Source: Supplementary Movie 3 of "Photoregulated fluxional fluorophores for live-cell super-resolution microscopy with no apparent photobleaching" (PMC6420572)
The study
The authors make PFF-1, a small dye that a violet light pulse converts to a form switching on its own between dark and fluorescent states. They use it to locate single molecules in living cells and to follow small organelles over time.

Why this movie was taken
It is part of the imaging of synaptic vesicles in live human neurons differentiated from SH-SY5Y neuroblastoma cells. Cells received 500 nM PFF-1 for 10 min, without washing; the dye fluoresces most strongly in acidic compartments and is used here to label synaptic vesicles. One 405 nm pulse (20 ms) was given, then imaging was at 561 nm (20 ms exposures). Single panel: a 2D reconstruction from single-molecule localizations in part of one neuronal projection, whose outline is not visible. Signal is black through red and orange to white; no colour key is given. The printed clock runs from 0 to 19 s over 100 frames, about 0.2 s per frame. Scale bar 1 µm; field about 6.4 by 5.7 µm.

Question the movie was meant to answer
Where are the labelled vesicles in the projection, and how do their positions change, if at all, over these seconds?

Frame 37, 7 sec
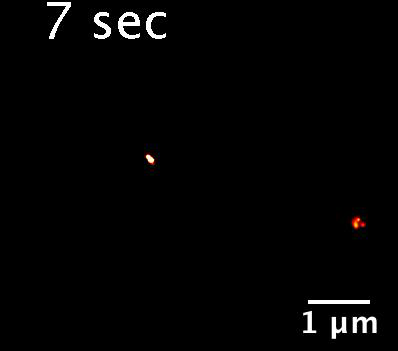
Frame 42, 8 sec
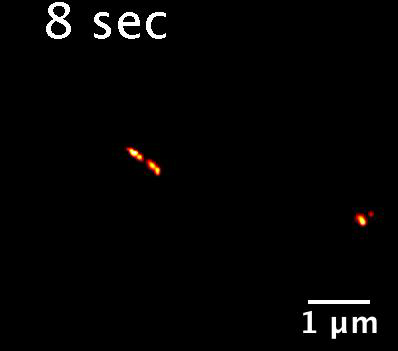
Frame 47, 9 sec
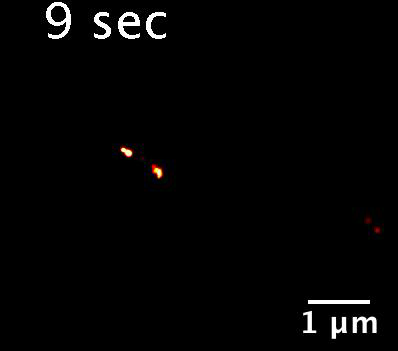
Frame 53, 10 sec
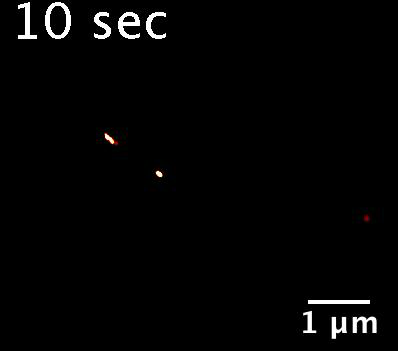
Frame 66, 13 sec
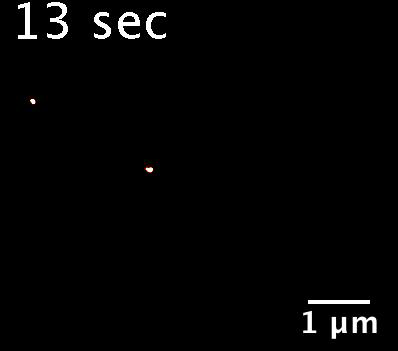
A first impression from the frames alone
The outer compartment's departure may begin as a slow outward creep about 4 s before the fast run, not as a springy return. Seen (positions read by eye): from about frame 29 the lone compartment moves outward in nearly every sampled frame. It passes its 0 s position by frames 37-40 without stopping. Through frames 42-51 the leading outer group continues the same way, apart from a small step back near 49-51, and it then runs at about 1 µm/s from about frame 53. The creep is roughly 0.1-0.2 µm/s. My notes read frames 24-37 as an elastic return to rest. Overshooting the start and merging into the run fits that poorly. Inference: a motor may have pulled for seconds against a tether or crowded site until the link gave way, so the record would show slow loaded movement, release and free run. Known: processive motors slow under load. The sharp change in speed near frame 53 is what release would look like.

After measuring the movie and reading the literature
Slow outward drift before a vesicle's run
In one event, a labelled spot edges outward before part of it shoots off along the neurite, but the early drift only returns it to where it had already been, two vesicles share the spot by then, and the runner halts for almost a second first, so a motor pulling on a tether that snaps is not shown.

Does the vesicle that runs outward at 10 s first creep for about 4 s as if pulling on a tether? This is one event. Load, tether and release could not be tested: the movie has no force readout, no raw localizations and no marker separating the two vesicles.

The outward movement is there. The shared spot moves 260 nm outward over frames 29-39, at about 0.15 µm/s. Its leading part gains 0.4-0.5 µm more by frame 52, and speed then jumps to about 1 µm/s.

Three observations weaken the tether story. First, no new ground is covered before frame 40: the spot was as far out at frames 6-11 as at 36-39. It started from an inner position because an arriving vesicle merged with it around frames 23-25. Second, from frame 40 the spot stretches and splits, one part going out and the other back, so the movement concerns two vesicles. Third, the outer part stands almost still for 0.8 s and only then runs. A halt could be a stall, so a loaded motor is not excluded.

Chance depends on the noise chosen. With the site's own earlier steps, so large a move appears in 6% (outward) or 15-16% (either way) of simulated walks; with the calm late steps, in none of 20,000. At 3 of 3 non-departing sites in Movie 2, shifts this large occur in 13-39% of ten-frame windows. The incoming vesicle changed between slow and fast repeatedly while travelling.

Some results go against my reading. The spot is no wider during the drift than before the merger. In simulation, merging two sources hides about 100 nm of shift, not 260 nm. The paper resolves a pair 128 nm apart. Real slow movement therefore stays possible, at about 20%.

The only other testable departure, V2 in Movie 2, shows no clear multi-second creep, though its last second is ambiguous. So 0 of 1 repeats.

The paper reports hotspot hopping, and Fig. 5c pictures the run but skips 6-10 s. It names the runner as the arriving vesicle; the pixels cannot settle that. The nearest known work is on axonal mitochondria, which have slow and fast directed states, with stationary ones acting as roadblocks that start the slow state (PMC6579510). Only this one sequence remains new.

Verdict: outward drift before the run is partly confirmed. Site wander, some image merging and a stop-and-go separation explain it best, at about 65%. The tether-and-release account is not supported.

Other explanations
1. Motor loaded against a tether, released at frame 52-53 (first reader), about 7%. For: slow then five times faster, with a knot at 52. Against: halt before the run, no new ground before frame 40, edge advance not significant. A halt could be a stall, so not excluded; no force readout.
2. Real slow directed movement without a proven load (slow motor state, actin, neurite or hotspot movement), about 20%. For: 9 of 12 outward centroid steps at 27-39; none in 20,000 with calm late noise; compact spot. Against: P = 0.06-0.16 with the site's own earlier noise.
3. The runner differs from the vesicle that crept: cuts across the others, undecided. Leader at 47-52 looks like the original (area 78, saturated fraction 0.47; original 57, 0.60), trailer like the incoming one (110, 0.17; incoming 120, 0.26), but the trailer sharpens to 32, 0.75 from frame 53, so overlap confounds this. The paper labels the runner V3, the arriving vesicle.
4. Elastic return to rest, about 5%: the spot passes its frame 1 position, though only to its earlier outer limit.
5. Stage drift or repeated frames, about 3%: no repeats, no step correlation; slow y drift not excluded.

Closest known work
PMC6579510 (opened), nearest: axonal mitochondria in zebrafish have stationary, slow and fast directed states; slow states last about 0.46 s and 0.30 µm, and stationary mitochondria act as roadblocks that start the slow state. Same: slow and fast states beside another organelle. Differs: mitochondria, 43 trajectories, shorter slow states.
PMC7578807 (opened): synaptic vesicles freed from clusters make about 1 µm active bouts started by nearby actin growth. Same: confined, then run. Differs: actin imaged; no slow loaded phase in the passages read.
PMC4674899 (opened): tethered axonal endosomes stall gradually and recoil; some resume. Differs: laser-induced tether; slowing and recoil rather than creep and run.
PMC3362565 (opened): vesicles exchange between boutons; no departure kinetics in the passages read.
PMC6420572 (source, opened): the run, not the drift.
Left as new: only the sequence in this single event (outward drift of a shared spot, split, halt, run), not a mechanism.

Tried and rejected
Common frame-to-frame drift and repeated frames. Identity from spot appearance: confounded by overlap. Knot counting to separate steady from stepwise creep: undecided. Image merging as the whole cause: too small in simulation and no extra spread seen. Neighbour switching as the source of the Movie 2 wander: rejected for most windows, since single-cluster windows give the same fractions. Positive control: the same tracking recovers the fast run and the incoming vesicle's speed changes. A dim speck inflates the edge at frame 26; no test window uses it. Correction: my first draft misprinted the edge sequence by one frame; it is now listed by frame.

